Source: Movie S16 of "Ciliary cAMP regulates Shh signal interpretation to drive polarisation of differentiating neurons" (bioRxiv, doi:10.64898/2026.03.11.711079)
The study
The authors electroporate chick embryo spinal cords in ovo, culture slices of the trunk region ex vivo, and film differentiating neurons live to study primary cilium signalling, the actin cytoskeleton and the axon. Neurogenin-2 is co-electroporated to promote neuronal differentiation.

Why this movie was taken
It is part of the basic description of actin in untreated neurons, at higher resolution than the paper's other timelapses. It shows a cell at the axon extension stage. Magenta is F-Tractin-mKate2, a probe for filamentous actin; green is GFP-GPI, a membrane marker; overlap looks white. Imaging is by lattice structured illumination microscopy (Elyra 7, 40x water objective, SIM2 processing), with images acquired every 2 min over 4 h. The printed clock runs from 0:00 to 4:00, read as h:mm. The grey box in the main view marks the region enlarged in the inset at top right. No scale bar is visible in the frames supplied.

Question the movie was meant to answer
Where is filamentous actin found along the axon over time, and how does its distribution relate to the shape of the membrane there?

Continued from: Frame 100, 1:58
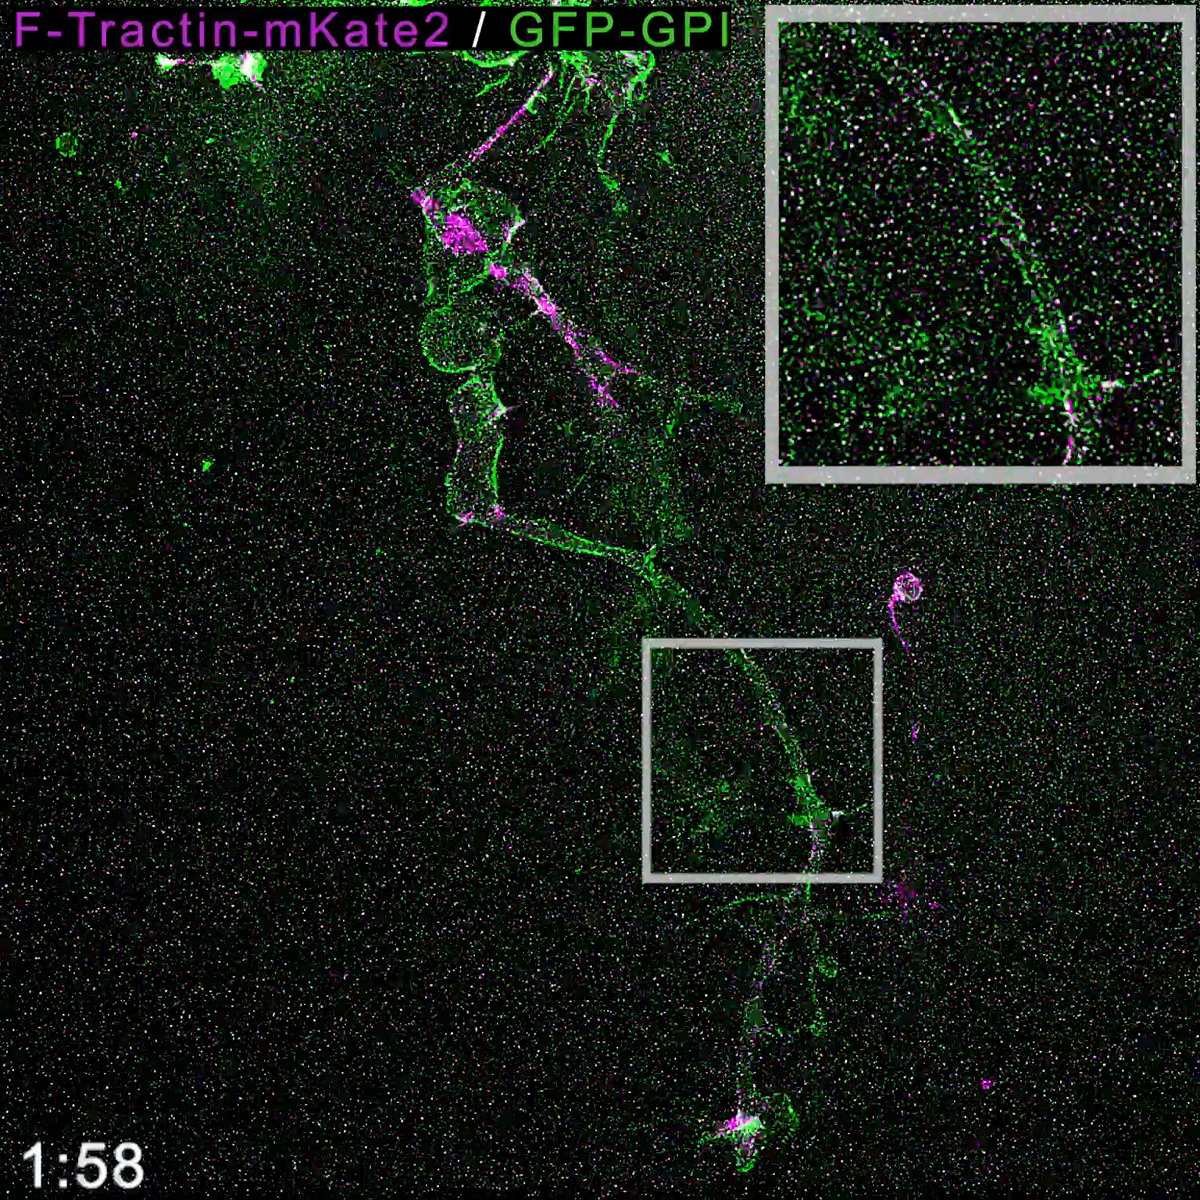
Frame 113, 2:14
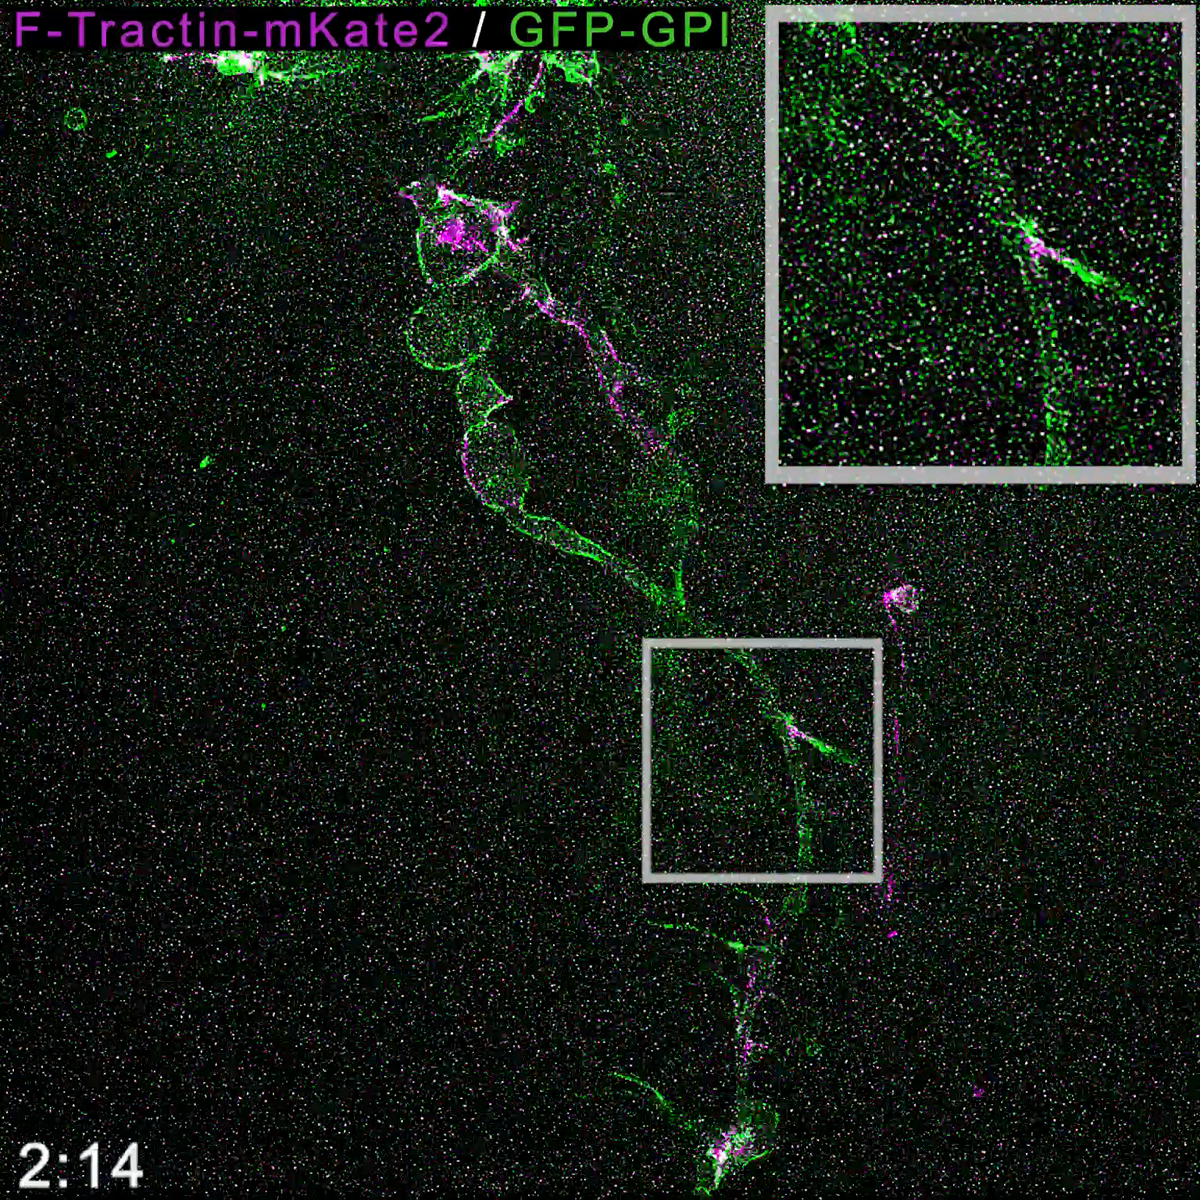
The axon moves actin out of the shaft into one protrusion, then abandons that site and opens another nearer the cell body. The distal site flares membrane to both sides at 2:02 with F-Tractin at the shaft edge through 2:04; at 2:06–2:08 the F-Tractin lies within the process, separated from the shaft by about a shaft width. As in the earlier mid-shaft episode, actin appears to migrate into the protrusion. It then shrinks back to a stub by 2:12 and is gone by 2:14. Meanwhile, shaft that had little actin at 2:08 carries a thin process by 2:10 and a strong F-Tractin focus by 2:12. By 2:14 that process is largely membrane beyond an actin-rich base. Appearing cell-bodyward of the old site, it argues against a single patch travelling toward the growth cone and favours fresh local assembly.

Nearer the cell body, the angular first bend rounds from about 2:02 into a swelling bordered by F-Tractin on one side, with a constriction just above it. Shifting cytoplasm and cortical tension could explain this, though neither is measured. By 2:08–2:14 a clear gap separates the rounded body at this axon's origin from the actin-rich body, with no visible bridge. The actin-rich process, which lengthens and thins, arises from the actin-rich body, so the two probably belong to different neurons, although a link outside the imaged depth cannot be excluded.

The second bend straightens. The growth cone, after brief filopodial outgrowth, holds a longer membrane-rich side process and edges slightly distally.

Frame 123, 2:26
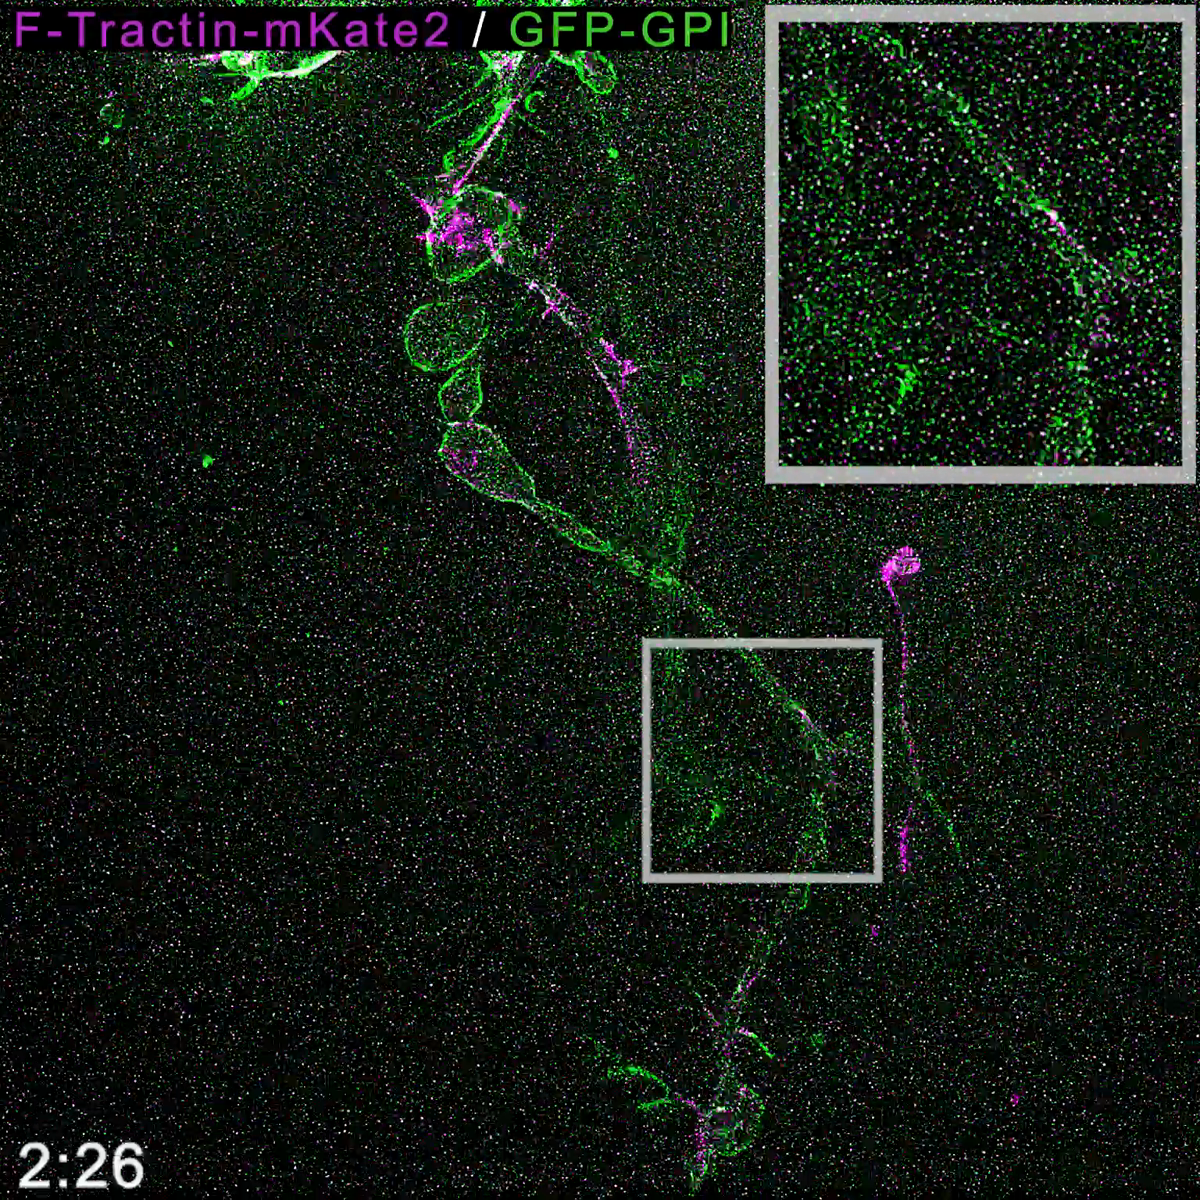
The axon moves its side protrusion a little further along the shaft, and the shaft bends toward it. In the enlarged segment, the focus adds a second process at 2:16, then both shorten as F-Tractin spreads distally along the shaft. By 2:22 a strongly F-Tractin-rich process projects from a more distal point, while an upper spike remains. This distal shift over a few minutes is compatible with a short-range actin wave, but two sites coexist from 2:20, so local assembly also fits. By 2:26 the process is mostly diffuse membrane, and F-Tractin lines the shaft just cell-bodyward.

The shaft is drawn sideways into a corner where this process leaves, and it straightens above. Pulling by an adherent process could explain this, although tension is unmeasured.

Nearer the cell body, the swelling becomes pear-shaped and loses its F-Tractin-lined edge. The growth cone rounds its membrane as its bright actin core weakens, without advancing. A nearby rounded ending becomes richer in F-Tractin and retreats slightly from its trailing strand.

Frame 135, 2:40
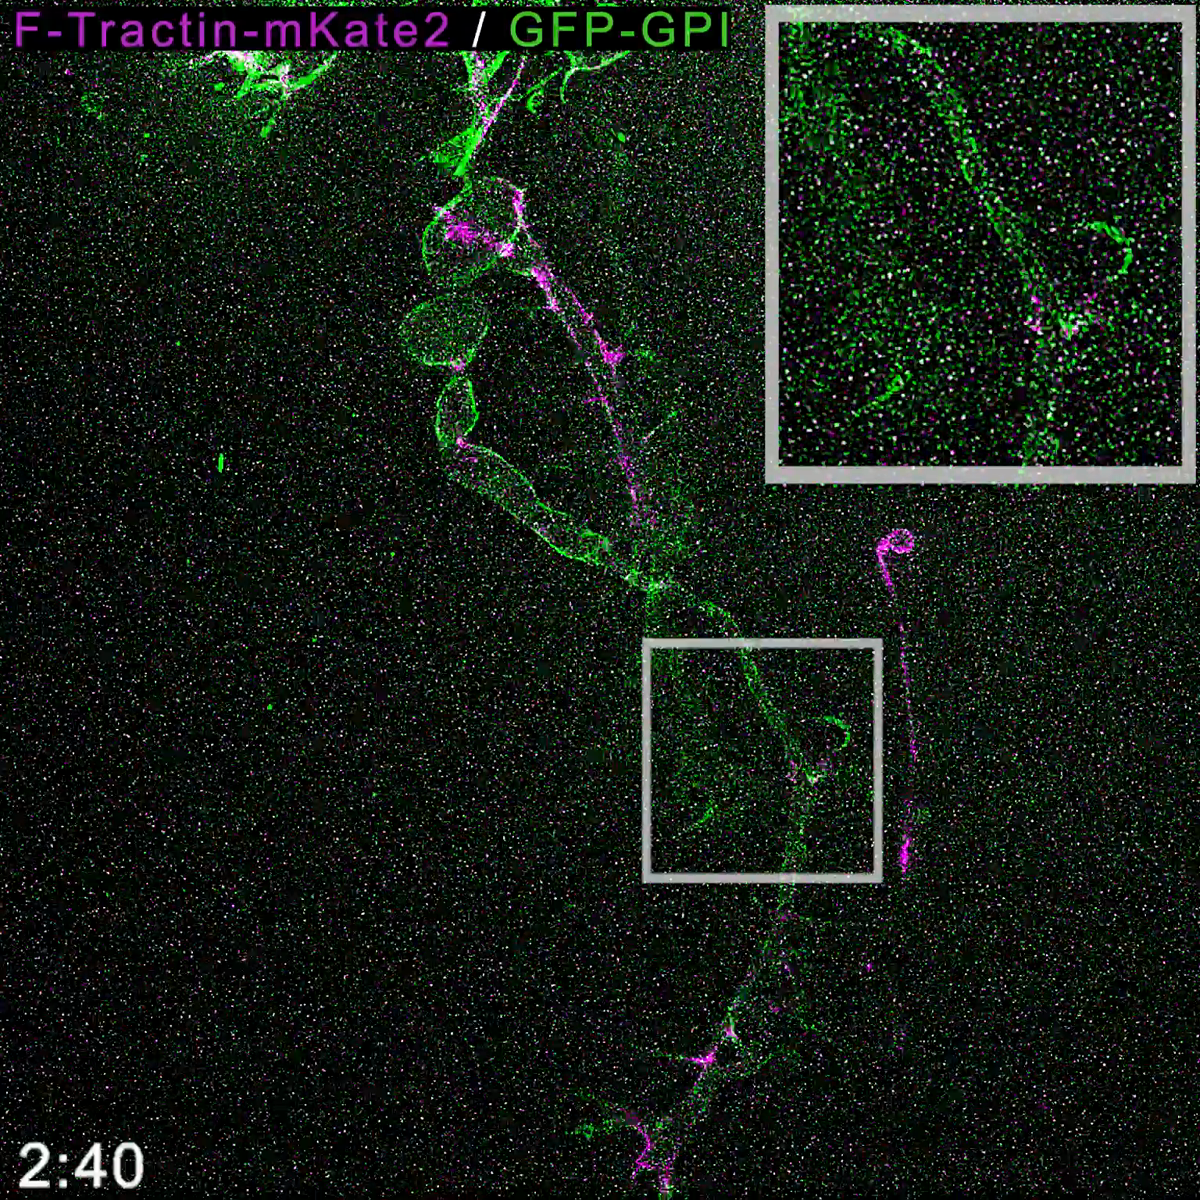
The axon uses the same stretch of shaft to protrude on both sides, then relaxes its sideways bend. In the enlarged segment, the F-Tractin just cell-bodyward of the corner condenses into a compact spot at 2:28 and fades by 2:30. A membrane-rich process then projects on the opposite side at the corner, gains F-Tractin at its base by 2:32, and shortens to a stub by 2:36. On the original side, a hooked, membrane-rich process becomes clear by 2:36, and F-Tractin gathers around the shaft and at the process base by 2:40. As the corner swings back, a new curve forms above it, consistent with loss of the suspected lateral pull.

Near the cell body, the pear-shaped swelling spreads distally, probably as cytoplasm shifts; at 2:40 F-Tractin marks the constrictions behind it.

The growth cone loses its rounded membrane by about 2:32, then rebuilds actin-rich projections at its neck and tip. Its front reaches the field edge, so advance is hard to judge.

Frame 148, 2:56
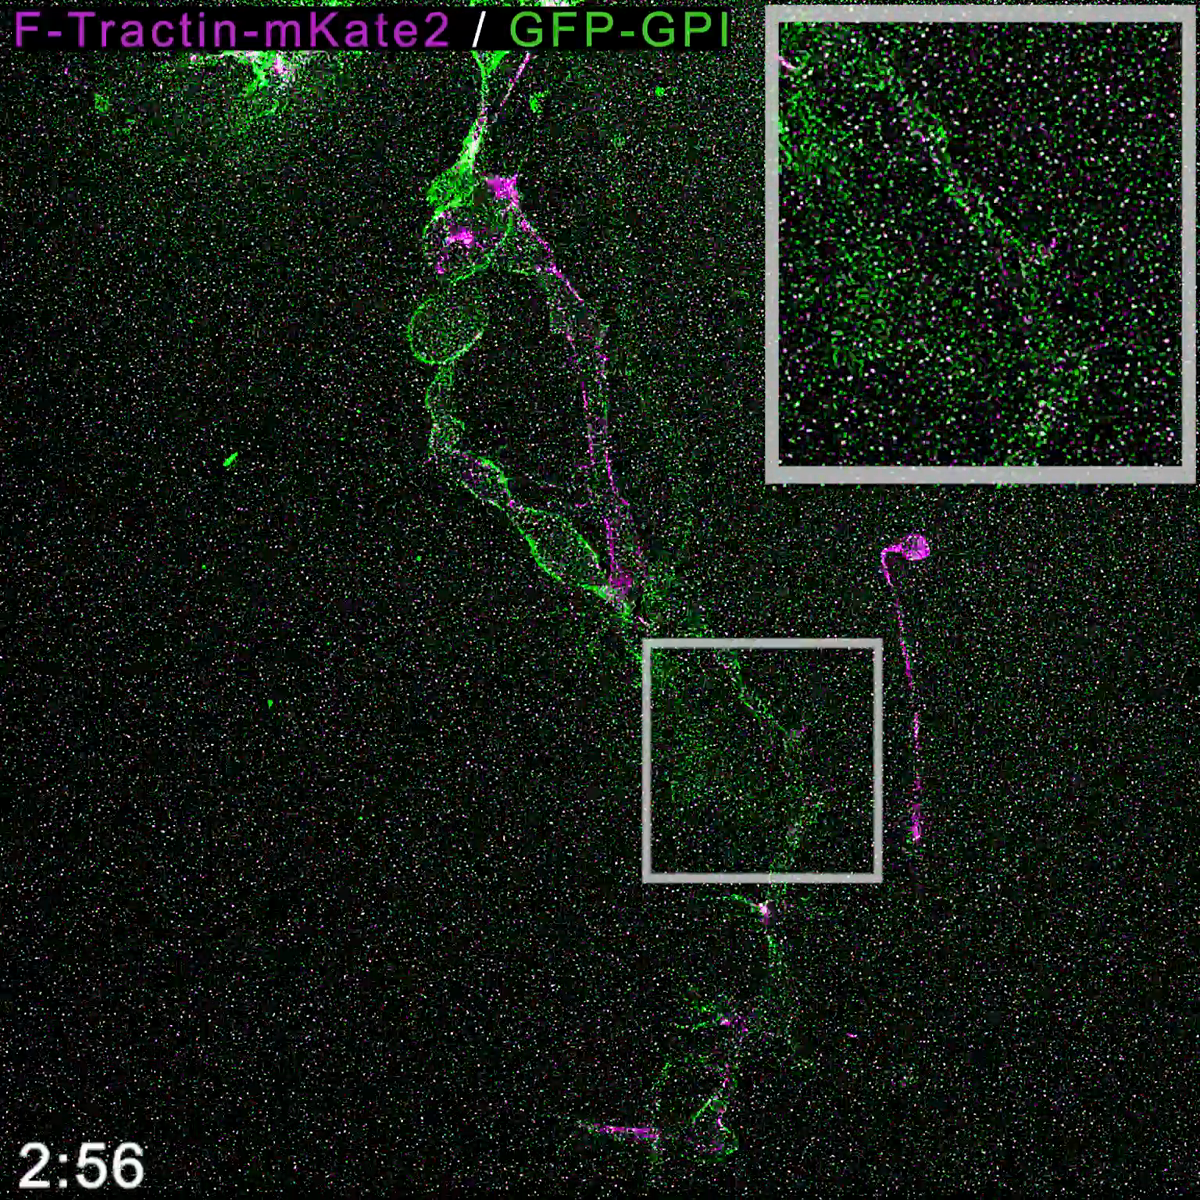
The axon runs through another protrusion cycle at its corner in the enlarged segment, then opens a site nearer the growth cone. Around 2:42, F-Tractin and membrane condense at the base of the hooked process. By 2:44–2:48 forked projections replace the hook; they shrink to a small F-Tractin spike by 2:54, which weakens by 2:56. Beyond the enlarged segment, a compact F-Tractin focus with a side process appears by 2:54, well separated from the spike, which favours local assembly.

Nearer the cell body, the shaft swelling becomes spindle-shaped against the second bend, while the segment behind it narrows. Cytoplasm or bulky cargo has probably shifted distally. The F-Tractin seen at the constrictions at 2:40 weakens, so narrowing outlasts it.

The growth cone pulls its front back inside the field and spreads sideways, with F-Tractin concentrated in a lateral rod: reorientation or partial withdrawal, not advance. The actin-rich process loses its side branch, and its F-Tractin-rich end reaches the second bend, although overlap cannot establish contact. On the far side of its cell body, a membrane-rich ending from outside the field comes to lie against the body, probably another cell's process meeting it.

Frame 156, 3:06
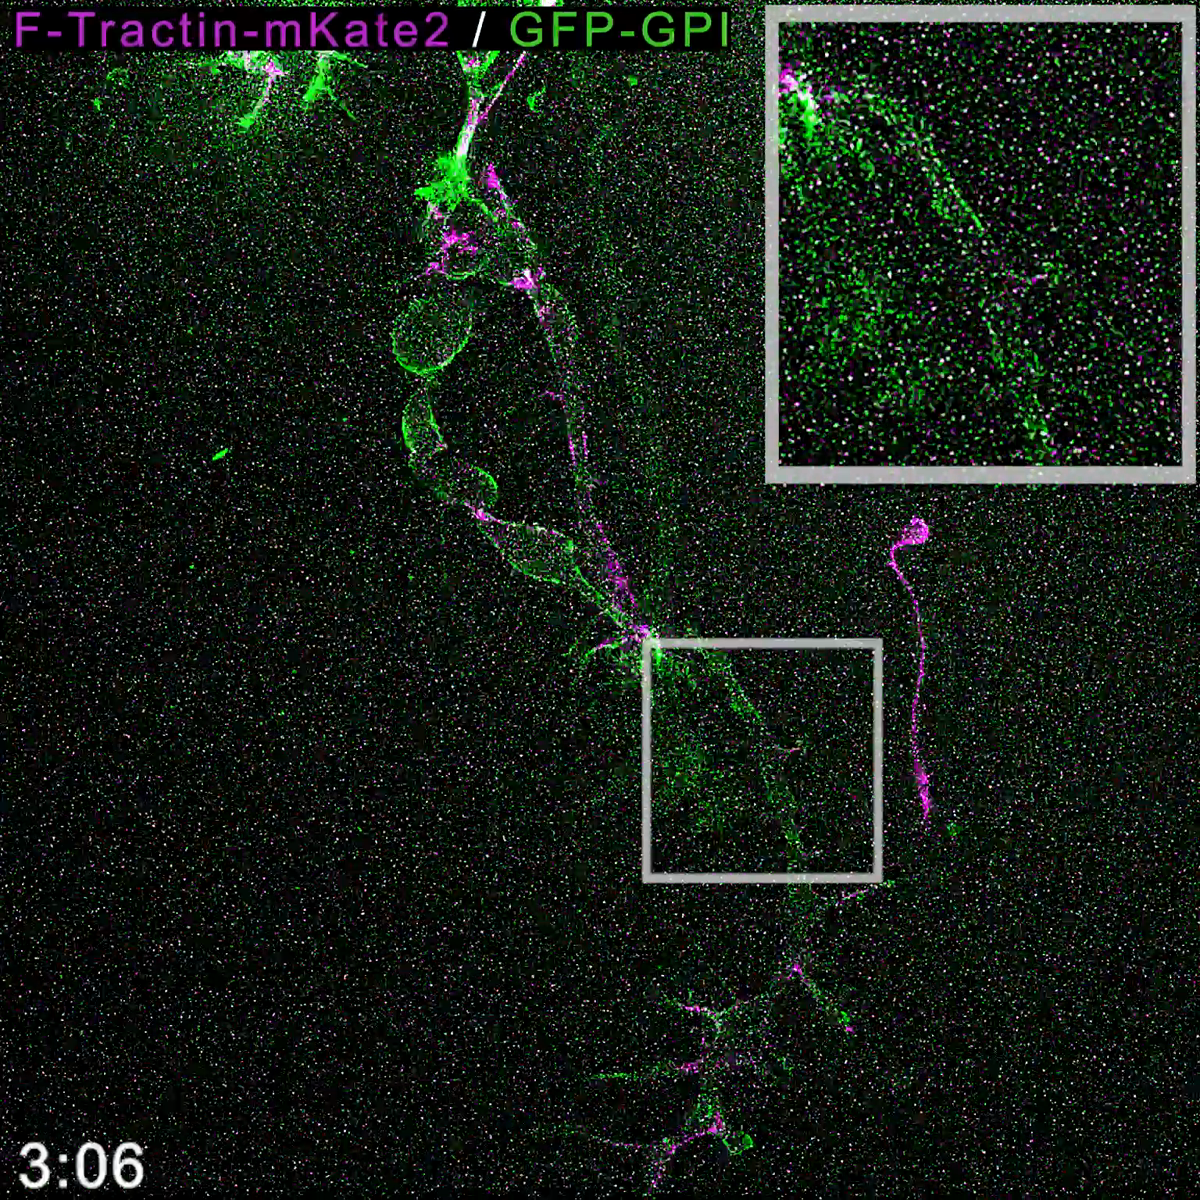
The axon straightens its corner and moves its protrusive activity to fresh sites nearer the growth cone. In the enlarged segment, the corner smooths by 3:00, consistent with release of a lateral pull. F-Tractin forms a short process at the segment's distal edge at 3:00–3:02, and a small spike at mid-segment by 3:02. Beyond the segment, the compact focus of 2:56 disperses by 3:00; by 3:02 F-Tractin marks a fork further toward the growth cone, from which a process lengthens through 3:06. Relocation with the swinging shaft or new assembly could both explain this.

The growth cone loses its lateral actin rod by 3:00, then builds several branched, F-Tractin-tipped projections, one again reaching the field edge. The withdrawal suspected at 2:56 was therefore brief.

The actin-rich process pushes its end past the second bend and splays filopodia by 3:06. With its own cell body and an ending like a growth cone, it is best read as a second neuron's axon, perhaps using the first as a track. F-Tractin also returns at the constriction behind the shaft swelling, fitting local cortical contraction.

